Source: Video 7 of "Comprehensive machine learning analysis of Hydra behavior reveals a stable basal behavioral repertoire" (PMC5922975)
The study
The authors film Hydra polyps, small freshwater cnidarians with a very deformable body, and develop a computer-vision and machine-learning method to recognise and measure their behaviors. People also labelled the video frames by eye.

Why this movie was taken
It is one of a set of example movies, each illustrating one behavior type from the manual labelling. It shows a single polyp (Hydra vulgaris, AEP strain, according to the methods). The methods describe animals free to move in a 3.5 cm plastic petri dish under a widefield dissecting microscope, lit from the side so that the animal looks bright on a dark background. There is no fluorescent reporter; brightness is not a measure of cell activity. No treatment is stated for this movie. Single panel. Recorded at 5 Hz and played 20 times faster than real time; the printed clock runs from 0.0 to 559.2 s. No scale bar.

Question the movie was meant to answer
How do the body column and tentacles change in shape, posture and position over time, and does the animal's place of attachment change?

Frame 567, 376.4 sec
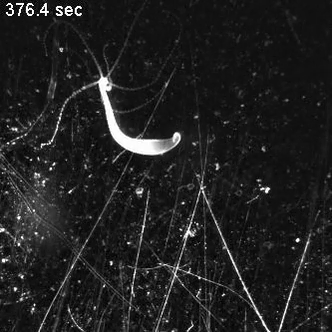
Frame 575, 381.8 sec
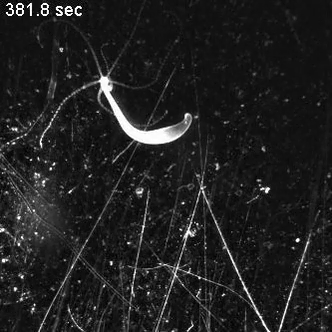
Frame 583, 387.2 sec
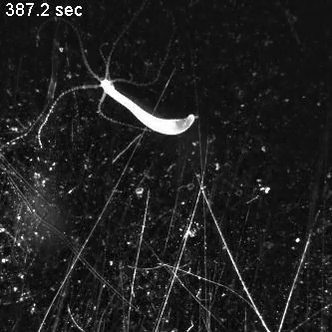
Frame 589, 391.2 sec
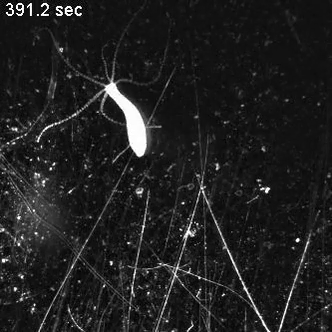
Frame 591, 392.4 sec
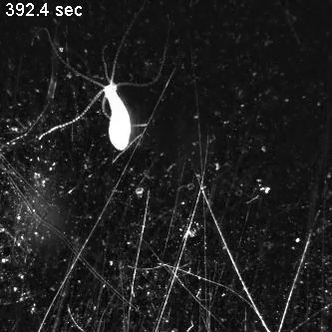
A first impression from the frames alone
The foot reverses its swing: a possible failed landing, recoil and second attempt. Seen: after release the free foot swings outward to one side of the head and nearly stops at about 382-388 s while the column straightens and shortens. It then whips back the opposite way. Rough head-to-foot bearings from the contact sheets go from about 20 degrees off vertical before release, to near 70 degrees at 382-387 s, to about 24 degrees at 391 s, under 10 degrees at 392 s, and slightly past vertical by 399 s. The foot finally settles on the side of the first swing. The notes describe a 45-degree turn but not that it undoes the pivot. Inference: the foot may have weakly touched down at 382-388 s, the contracting column pulled it loose, and the polyp balled up and tried again. The whip and the original release both take about 1.4 s. An out-of-plane swing or a programmed two-stroke movement would also fit.

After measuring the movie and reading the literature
Hydra's loosened foot nearly stops, then snaps back
In one Hydra somersault, the already loosened foot swung outward and stayed almost still for about four seconds while the body shortened and straightened, then snapped back; it may have briefly caught on the dish, but contact could not be seen.

Contact between foot and dish was not seen and cannot be tested in this top view. What follows is one event in one animal, compared with one other somersault.

The reported reversal is real. The head is anchored and the foot leaves its old site at about 358 s and swings out. Head-to-foot bearing rises from about 15 to 65-68 degrees at 383-387 s, then falls to 33, 22 and 9 degrees and reaches vertical by about 394 s. The fastest step is about 45 px in 1.3 s.

The first reading needs two corrections. The outward swing paused twice, at 370-374 and 382-385 s, and each time the whole animal was still, so the pause is not evidence of landing. And shortening began after the pause, not during it.

The informative interval is 384.8-388.8 s. Length fell from 132 to 104 px and the bend flattened from 36 to 7 px, yet head-foot distance stayed at 91-94 px. Mid-body moved 24.5 px, the foot 9 px, a ratio of 0.37; in the five other moving intervals it was 1.4-4.0 (ratios derived). The foot then snapped away. Three thresholds agree for these frames.

Video 11 gives a positive control: with its foot on the original site, the bent column shortens and straightens while the foot stays within about 2 px, then the foot creeps and jumps as the body balls up. Contraction with a swing back to vertical thus occurs in 2 of 2 somersaults and is ordinary. The outward swing and hold after an earlier release occur in 1 of 2.

I infer that the foot was briefly held and torn loose by the normal contraction (about 50%). Several measurements go against this: the foot first crept outward, not toward the head; it lacked the slow inward creep seen before Video 11's jump; the snap was sideways with a reversed bend; no residue or moved speck was found. An active straightening and counter-bend without contact is a serious rival (about 35%), and lift out of plane is not excluded. A failed landing that triggered a second attempt is not supported, since balling up follows anyway.

The paper gives the sequence contraction, bending, contraction and says execution varies. Fig. 1l skips from 315.4 to 392.2 s, omitting this episode. The nearest paper opened, PMC9589958, reports temporary attachments of 2-33 min and muscular detachment; a hold of seconds inside a somersault would be the new part. Two key somersault papers were unavailable. Side-view films of the disc would decide.

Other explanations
1) Active two-part movement with no contact (about 35%). For: sag passes smoothly through zero (36, 27, 15, 7, -11); the foot's early outward creep is what a free straightening column would do; straightening can offset shortening so that the foot seems still. Against: the offset must hold for three steps and end in an abrupt snap.
2) Out-of-plane lift of a free foot (about 12%; may combine with 1). For: by 402 s the ball is probably a headstand seen end-on (inference). Against: halo (25-30) and edge gradient (67-76) barely change at 579-589, a weak test.
3) A tentacle holding the foot (under 5%): the visible tentacle does not reach the foot at 585.
4) Tracking, splice or scaling artefact (under 2%): visible by eye, background continuous, thresholds agree.

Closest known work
Nearest on mechanism: PMC9589958 (opened): Hydra adheres temporarily, likely detaches by muscle contraction, leaves a transparent footprint; attachments before voluntary detachment lasted 2-33 min (n=15). Same: attachment and muscular detachment. Left as new, if contact is real: a hold of seconds, inside a somersault.
PMC5922975 (opened): same movie and ordinary step sequence; no foot trajectory or hold found.
PMC5080974 (opened): adhesive genes; muscle-mediated detachment; no somersault kinematics.
PMC11449437 (opened): scores somersaults as foot jumps at 1 frame/s; no brief touchdown in the passages read.
PMC13004499 (opened): cites Hym-248 as driving somersaulting; no foot mechanics in passages read.
Naik et al. 2020 and Yamamoto & Yuste 2023, likeliest to describe the steps, were not found and are unread, so absence from print is not established.

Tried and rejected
- The 382-385 s pause as touchdown: rejected; whole animal still, as also at 370-374 s.
- Displaced particle or residue: none. The speck is at (196.0,116.3) after the foot leaves; before/after mean -0.37 grey levels, extremes 7-9 against control SD 3.2. Counts against contact only weakly.
- Strictly fixed foot: rejected; it creeps 9 px, at first outward.
- Pure recoil along the column: rejected; the snap is mostly sideways with reversed bend.
- Defocus as a sign of lift: no clear change.
- First segmentation lost the dim foot, replaced. First Video 11 track had the same fault at 292-301, corrected.
- Final landing at the pause site: rejected by eye; (162,91) against (188,119).

